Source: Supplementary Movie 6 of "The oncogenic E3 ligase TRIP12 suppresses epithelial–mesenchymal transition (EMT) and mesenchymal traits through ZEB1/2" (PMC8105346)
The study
The authors stably deplete the E3 ubiquitin ligase TRIP12 with shRNA in MCF10A cells, a non-tumour human breast epithelial line, and test what this does to gene expression, cell shape and cell movement.

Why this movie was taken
It is one of a set of scratch-wound assays comparing control and TRIP12-depleted cells, each with or without added TRIP12. These cells carry shTRIP12-2 (6427–6447) plus the empty LHCX vector, so TRIP12 is depleted and not restored. A cell layer in serum-free medium with additives was scratched with a pipette tip and imaged until wound closure. Single panel, transmitted light in greyscale, no fluorescent marker, 10X. Images were captured every 0.5 h; no clock is printed. Scale bar 100 µm. Coloured overlays are manual tracks (ImageJ MTrackJ) of fifteen cells: each colour and number marks a track, circles are frame-by-frame positions, and lines join them. Colours carry no other meaning.

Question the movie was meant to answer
How do individual TRIP12-depleted cells move during wound closure, in direction, path and relation to neighbouring cells?

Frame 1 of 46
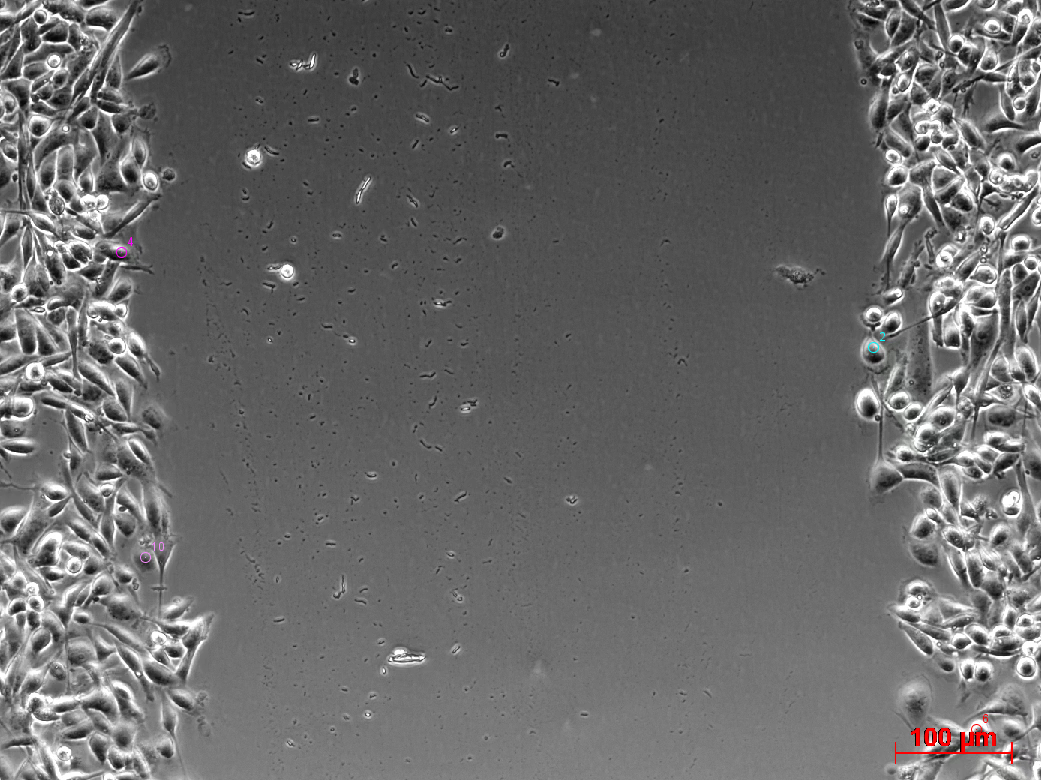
The MCF10A cells on both banks have just lost their neighbours along one side and now face a bare gap of roughly 600 µm, which they must cross by crawling. MCF10A cells normally form a cobblestone epithelium joined by E-cadherin junctions. After a scratch, edge cells extend Rac-driven, actin-rich lamellipodia, and junctions pass tension back to the followers, so the layer tends to advance as a sheet. TRIP12, a ubiquitin ligase that helps control protein turnover and chromatin-linked processes, is depleted here and not restored. The movie tests whether such cells still advance together or move off one by one.

The layer already looks loosely knit for an epithelium: many cells are spindle-shaped or carry long, thin processes, bare substrate shows between neighbours, and the margins are ragged. This fits weakened cohesion, although incomplete confluence, the serum-free medium or scratch damage could contribute, and without labels junctions cannot be judged directly. Migration has barely begun. Few edge cells show broad lamellipodia, several beside track 2 are rounded and phase-bright, probably poorly spread after the injury, and the gap holds only scattered remnants and a couple of round, probably detached cells. The tracks are still single starting points, so no direction can be read yet.

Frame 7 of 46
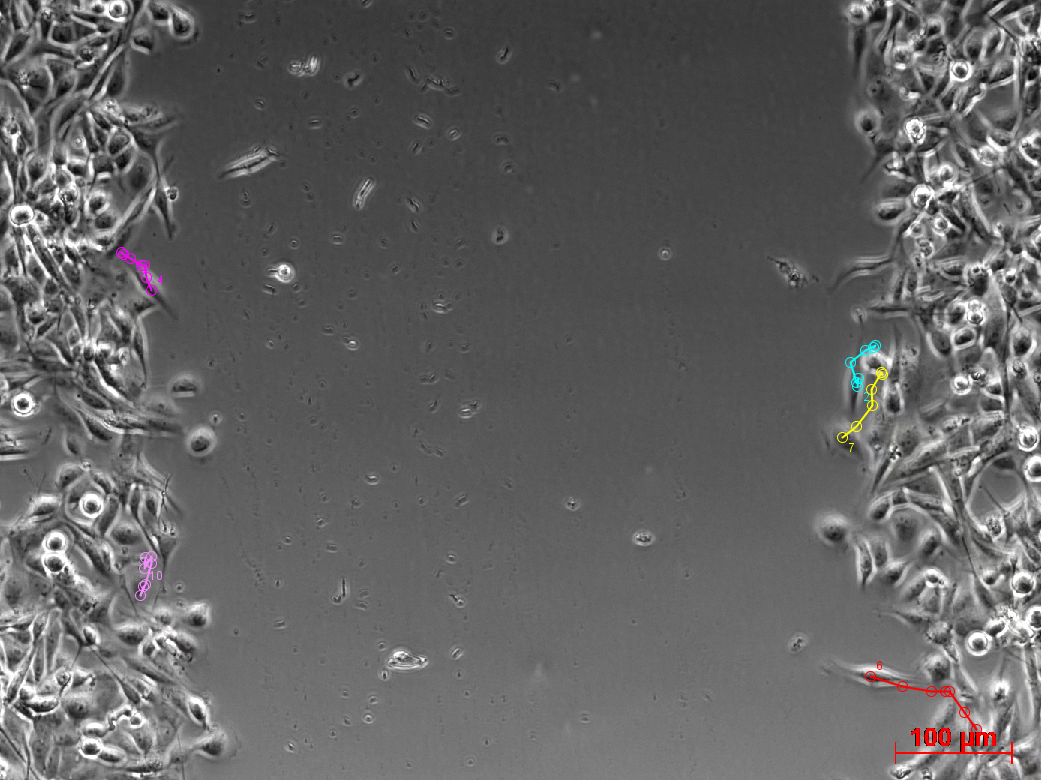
The edge cells have recovered from the scratch and begun to crawl, but each on its own course. Several rounded cells around track 2 have flattened, supporting the idea that they were poorly spread after injury. Cell 6 first moved along the margin, paused, then accelerated to roughly 50 µm/h straight into the gap as a spindle with a long leading process, outpacing its neighbours. Cells 2 and 7 started side by side, yet 7 kept moving obliquely along the edge while 2 turned and stalled. On the opposite bank, cell 4 moved obliquely toward the gap and cell 10 only along the margin.

The sheet front itself has scarcely advanced in 3 h. Such divergence suggests that free space polarises some cells while junctions align neighbours poorly, though early wound edges are often uneven and only a few cells are tracked.

One round cell in the gap has spread into a spindle, so it was alive and able to attach, not just detached debris.

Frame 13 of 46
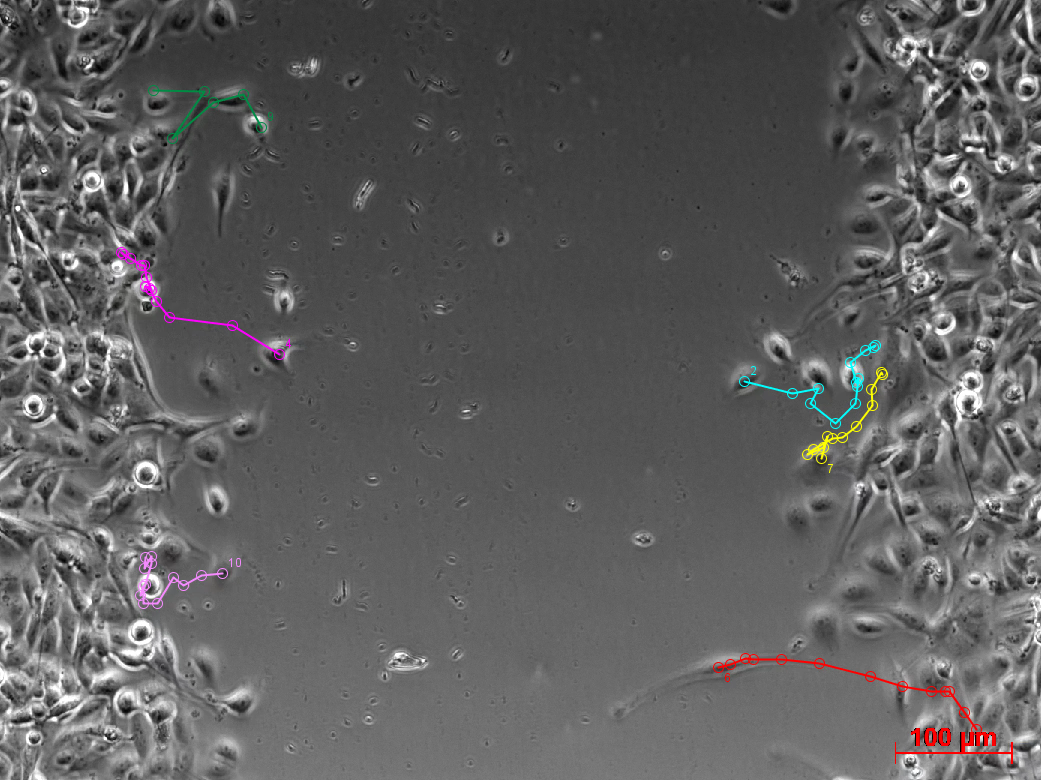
The margin has begun to disperse: individual cells now leave both banks and enter the gap with bare substrate behind them, while the bulk of each layer advances only modestly. Cell 4 lingered at the edge for about 2 h, then broke away and covered the last two steps at roughly 100 µm/h. Such a stall followed by a burst would fit final release of adhesions or a trailing process, though no junctions are labelled. Cells 2 and 10 turned from moving along the edge into the gap, and 7 advanced a little before doubling back. These courses strengthen the case for weak coordination.

TRIP12-depleted cells also divide here. At about 4.5 h two rounded cells on the bank of cells 2 and 7 reach anaphase, and half an hour later each is two cells. The daughters at the margin flatten apart with bare substrate between them, so division adds cells without building an attached pair.

Cell 6 slowed from nearly 90 to about 20 µm/h while its leading process lengthened to about 90 µm. Its protrusion is outrunning translocation of the body, probably because rear detachment or contraction lags. The newly tracked cell high on the opposite bank zigzags so widely that some reversals may be identity errors between half-hourly images.

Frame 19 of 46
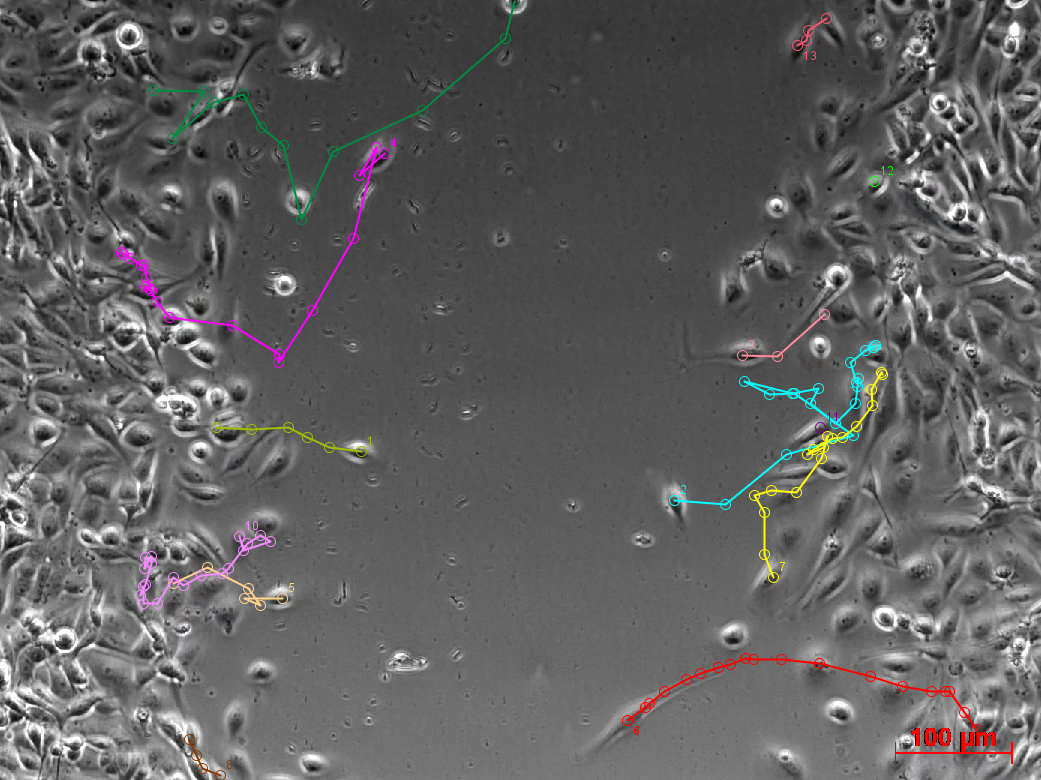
The cells now switch between two ways of moving, and the wound fills with separate individuals. Cell 4 paused as a spindle, then rounded, turned sharply and ran along the gap at up to about 150 µm/h before slowing and flattening again. The tracked cell above it did much the same, faster still, and reached the edge of the field. Such speeds in round, poorly spread cells suggest weak adhesion, either amoeboid-like crawling or passive drift. A neighbouring round cell stayed put, which argues against bulk flow alone.

Cell 1 shows the slower, spread mode: it left a strand of cells at about 50 µm/h, stretched, then became compact and separate, probably as its rear released. Cell 6's body gained about 90 µm while its leading process shortened, supporting the earlier idea of a lagging body.

Neighbours still diverge: cell 2 doubled back before re-entering the gap, 7 turned along it, and 5 followed part of 10's path before parting from it.

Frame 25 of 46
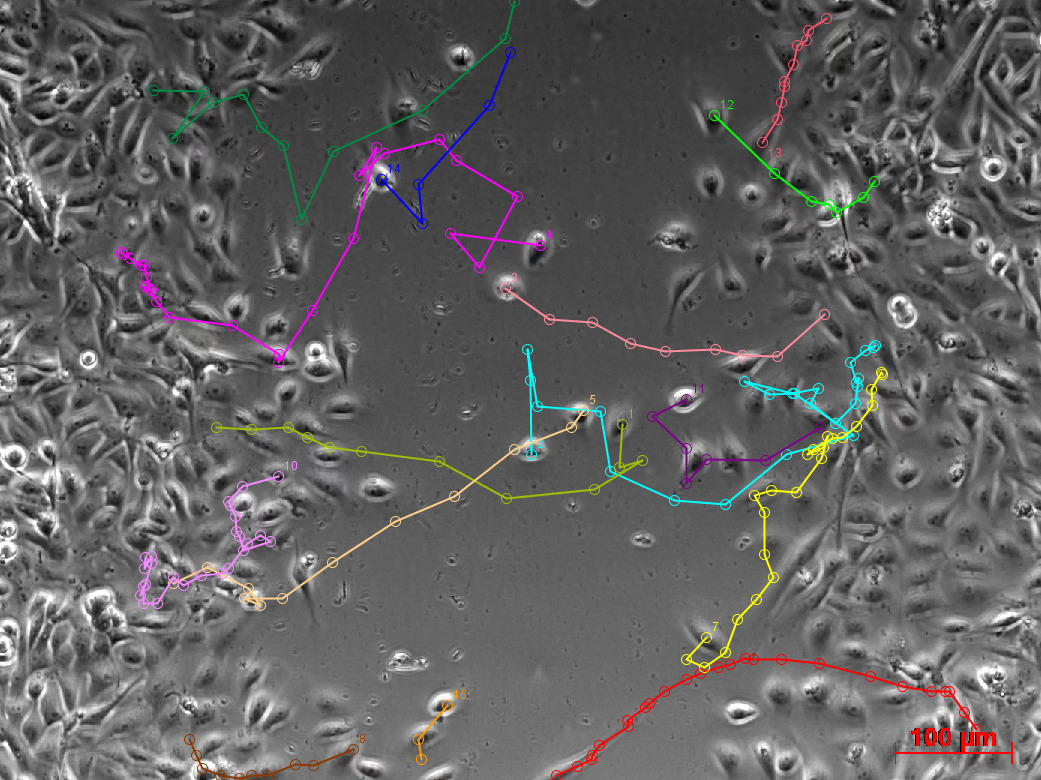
The gap is now being crossed by dispersed single cells from both banks, which meet in its middle before either layer arrives. Cell 5 shows the most persistent run, nearly straight at about 105–130 µm/h for 2.5 h. Cell 1, compact after separating, reached about 150 µm/h. Meanwhile cell 2 and the tracked cell beside it crossed the opposite way. Such simultaneous opposed courses weaken passive drift and favour active crawling, probably with weak adhesion that releases easily.

Near mid-gap persistence drops: 5 slows to about 35 µm/h, 1 slows and turns, and 2 reverses over about 90 µm in two steps, slowly and then at about 125 µm/h. Cell 1's turn comes as its centre gets within about 40 µm of cell 11 from the other bank, which fits contact inhibition. Spontaneous repolarisation is as likely elsewhere: cells 4 and 7 turn without an obvious collision, and 2 turns back while 5 is still about 85 µm away. The meeting cells have not formed a sheet.

Behind them, flattened, spread cells fill in the left bank loosely around slow-moving cell 10, and a figure-eight pair in the opposite bank suggests that division continues. Cell 6 has reached the field's edge. Track 14 starts near where an earlier cell left, so it may be that cell returning.

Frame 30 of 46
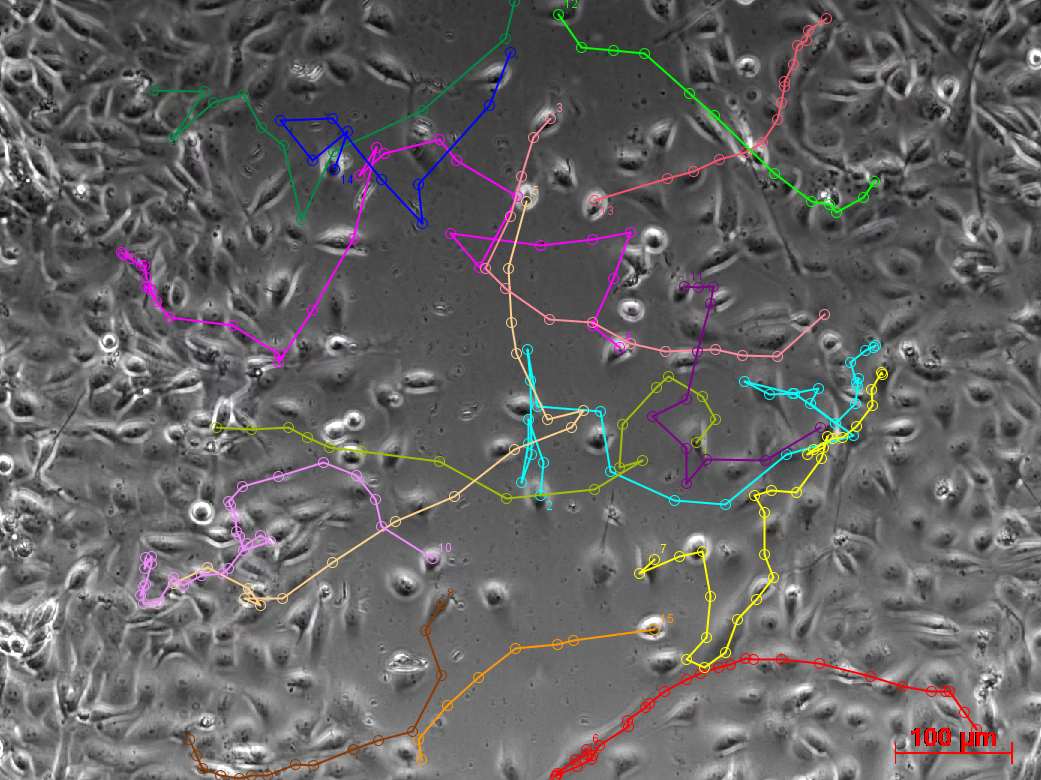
The wound is closing by infiltration: more cells leave the banks, while those already mid-gap wander instead of pairing into an epithelium. Cell 10, long slow in the left bank, has broken out at up to about 100 µm/h. Cell 13 turned from its margin into the gap, cell 8 curved inward, and 15 crossed from the left; 13 and 15 each end with a single fast step, at roughly 130–140 µm/h.

Mid-gap, cells 3 and 5 turned sharply and ran along the wound, 5 reaching about 120 µm/h. Cell 4 turned the opposite way, 1 looped, and 2 shuttled back and forth. This strengthens the case for active, independent crawling: front–rear polarity probably holds for an hour or two, then resets without junctions to align it. Cells 2 and 5 passed with their centres nearly 60 µm apart and then separated, with no body contact visible, and 1 curves without a clear collision. These turns therefore do not need contact repulsion, although brief touching between half-hourly images cannot be excluded.

Behind them, flattened cells spread into a loose, gappy layer, so substrate is being covered faster than cohesion visibly returns.

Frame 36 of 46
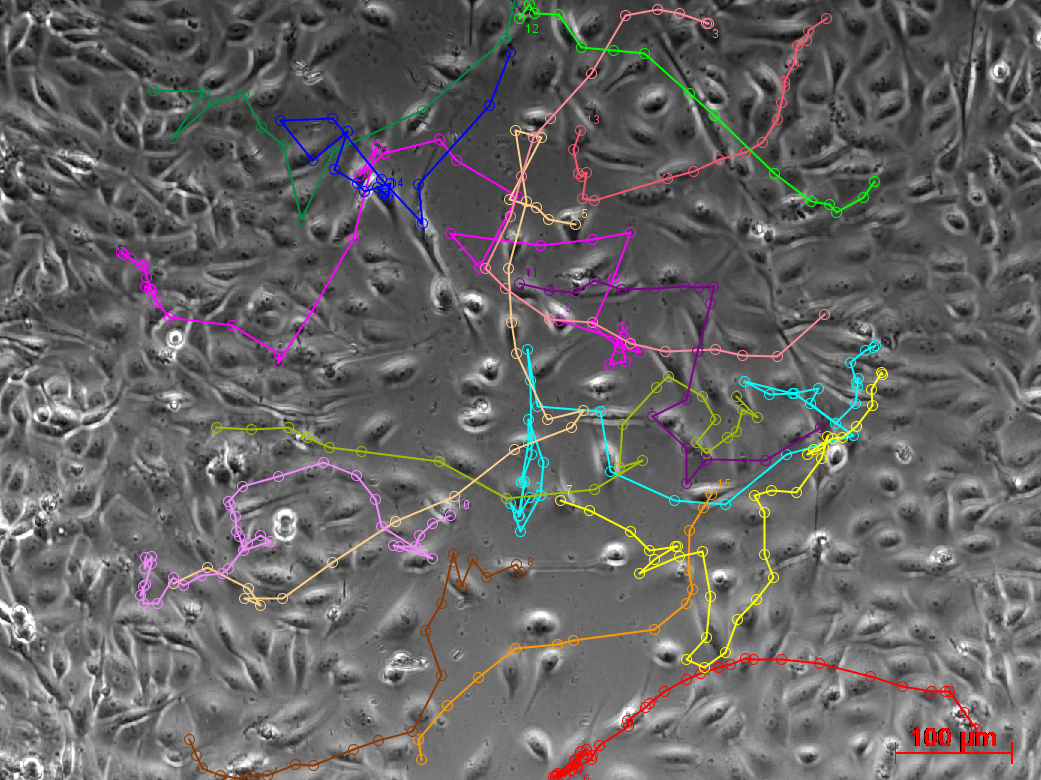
The banks now meet through a loose mesh of intermingled cells, and crowding probably shortens their runs. Cell 2's shuttling shrinks to a stretch of about 45 µm, although it still reverses at up to about 60 µm/h. Cell 14 barely moves, 13 and 10 slow, and 4 jitters locally until a last jump of nearly 60 µm. More neighbours and stronger spreading could both restrain them. Motility itself persists: cell 11 crosses almost straight at about 50 µm/h, 7 doubles back and then re-enters open space, and 3 sprints along the wound before curving toward its original bank.

Around 11, spindle cells lie roughly parallel, with long processes reaching past neighbours. This may be local contact alignment, but they form no cobblestone sheet, and gaps remain between them.

Division continues to add cells: one in the left layer rounds up and becomes a bright doublet within about half an hour, and another figure-eight pair appears near cell 10's path. Coverage is therefore not purely migratory.

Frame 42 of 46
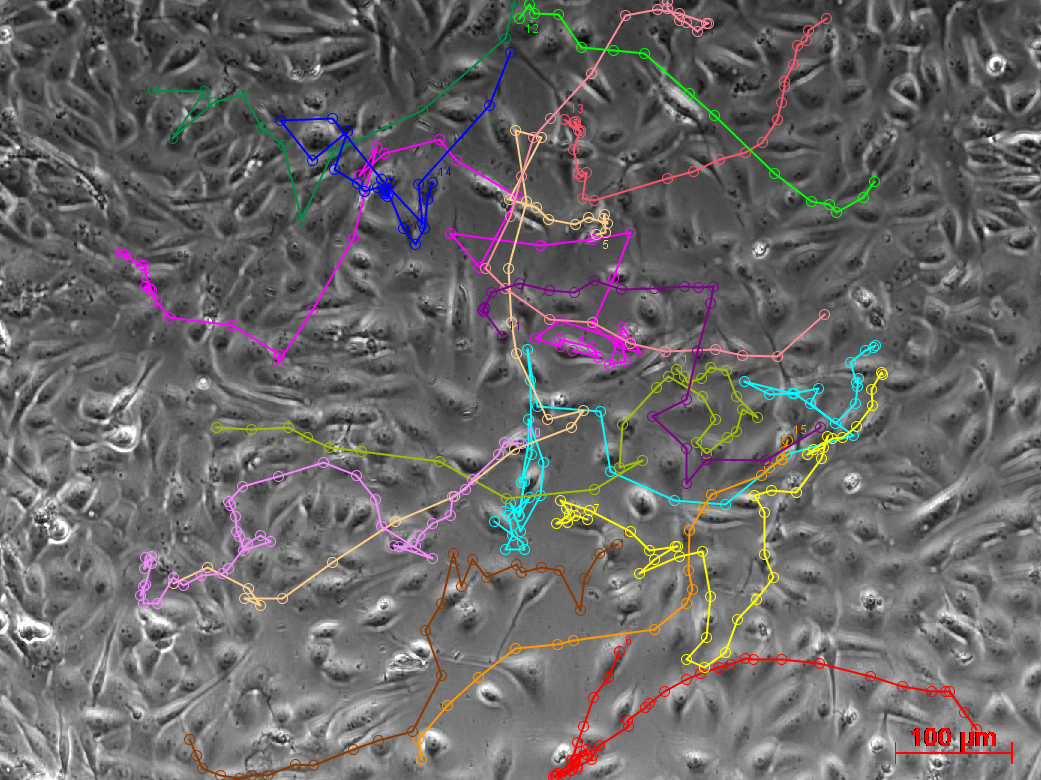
The wound is nearly covered, and most tracked cells now hold their ground instead of travelling. Cells 5, 2, 7 and 13 jitter within about 15–45 µm, 11 curls round and slows after its long crossing, and 10 advances at up to roughly 60 µm/h before stalling mid-gap. Crowding probably contributes, but 2 and 7 stall beside substrate that is still open, so flatter, stronger adhesion or loss of stable polarity may matter too.

Mobility still varies from cell to cell. Cell 6, which had lingered at the field's edge, reverses polarity: it sends a new long process back toward open substrate and follows it for about 100 µm at roughly 30–50 µm/h. Cell 8, a thin spindle with a trailing process, dips and then turns back. Cell 1 circles back close to its earlier path, while 15 makes one step at about 90 µm/h toward the opposite bank and then creeps, so arrival among neighbours does not impose a common direction.

The centre fills with flattened and spindle cells, yet gaps persist and no cobblestone sheet forms: contact has increased without visible return of epithelial order.

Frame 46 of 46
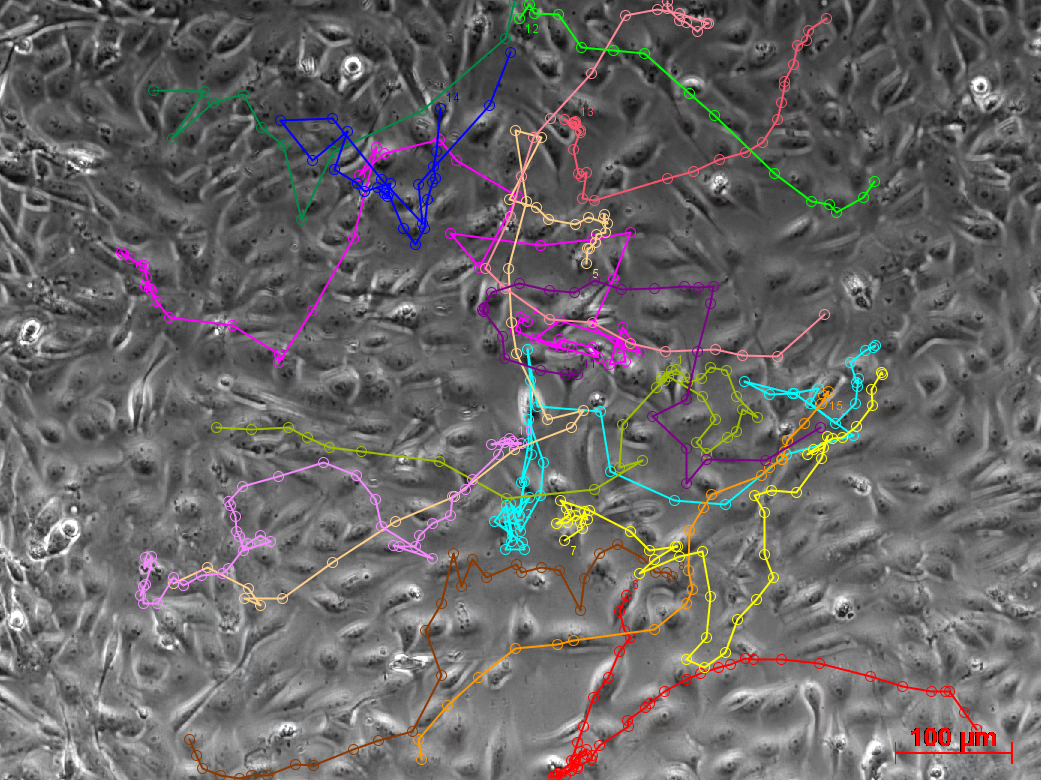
After 22.5 h the wound is covered almost everywhere, yet the TRIP12-depleted cells still behave as individuals, only slowed. Cells 1, 2, 10 and 13 hold within tens of micrometres, and 6 slows to about 25–30 µm/h. Small bare patches remain around 6 and 7, so lack of space alone does not explain the slowing.

Contact has not switched motility off. Cell 11, which had curled and slowed, heads back toward its original bank at up to about 60–70 µm/h, while 14 stays still, then leaves in a late run at roughly 80 µm/h. Cell 15 reaches the opposite bank and stalls. Polarity probably still resets cell by cell.

The healed area is a crowded mixture of flattened and spindle cells, not a cobblestone sheet. This mesenchymal-like pattern fits weakened junctional coupling, probably a partial epithelial–mesenchymal shift. Junctions are unlabelled, however, and attributing it to TRIP12 loss requires the control and rescue movies.

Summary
TRIP12-depleted MCF10A cells closed a gap of roughly 600 µm by dispersing ahead of loose, gappy banks. A wound edge gives cells free space that polarises protrusion, and junctions normally align neighbours. Here the layer was loosely knit from the start. By 3 h, edge cells crawled on divergent courses, and by 6 h individuals such as cells 4 and 6 had left bare substrate behind them. Each bank followed slowly, by about 130 µm in 12 h. From 9 to 14.5 h, cells from both banks crossed separately, some at 100–150 µm/h, and met mid-gap, where many turned, looped or shuttled. By 17.5 h the banks met through a loose mesh, helped by several divisions from about 4.5 h onward. Most tracked cells then slowed, although cells 11 and 14 later ran again. At 22.5 h flattened and spindle cells covered nearly all the wound without cobblestone order. Weak junctional coupling probably underlies this, but junctions were not labelled. Loss of E-cadherin alone may not suffice: MCF10A cells lacking it keep a cobblestone layer, though with gaps, and close wounds more slowly than normal [PMC4131020]. A broader, partial epithelial–mesenchymal shift is therefore a better guess.

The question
TRIP12-depleted cells move largely as individuals: they start toward the gap, then follow winding paths with frequent turns and reversals, and neighbours part company. Cells 2 and 7 start side by side but diverge (frames 7–25), cells 5 and 10 share a route and then separate (frames 14–19), and mid-gap meetings produce no common direction (frames 25–46). The movie answers the descriptive question clearly for these fifteen cells. It answers only partly for the population, because the tracks were hand-picked, some start late, and long half-hourly jumps risk identity errors. It cannot by itself show that TRIP12 loss is the cause. The companion movies support that reading: control banks advance as continuous sheets, nearly close a gap of about 700 µm by 12 h and end as cobblestone. With TRIP12 added back, many tracks look more direct and the layer more continuous, but single cells still enter the gap, so rescue looks partial. Each is one field, and starting density differs.

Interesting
First, cells alternate between spread, slower crawling and compact, fast runs (cells 1 and 4, 6–12 h). This could be a mesenchymal–amoeboid switch. Confidence is moderate, since drift is not fully excluded. Imaging every 1–2 min with paxillin and F-actin reporters, with ROCK inhibition, would test it.

Second, fast single cells do not close the wound fastest. Cells 2 and 5 covered about 1,250 and 960 µm of path for net displacements of only about 340 and 440 µm, while the control sheet closed sooner. Cells 2 and 7 even stop travelling beside open substrate (frames 36–42), so polarity may decay, or adhesion strengthen, without crowding. The wandering is clear; its cause is uncertain. Sparse, unwounded cultures imaged equally long, with Rac biosensors and focal-adhesion measurements, would separate time from density.

Third, compact, phase-bright cells in the banks become flatter and apparently larger by 22.5 h, so spreading and thinning of the banks probably supply much of the coverage. Confidence is moderate, because phase contrast shows margins poorly. Membrane and nuclear labels would measure cell area and density, and blocking division with mitomycin C would isolate the contribution of spreading and migration.

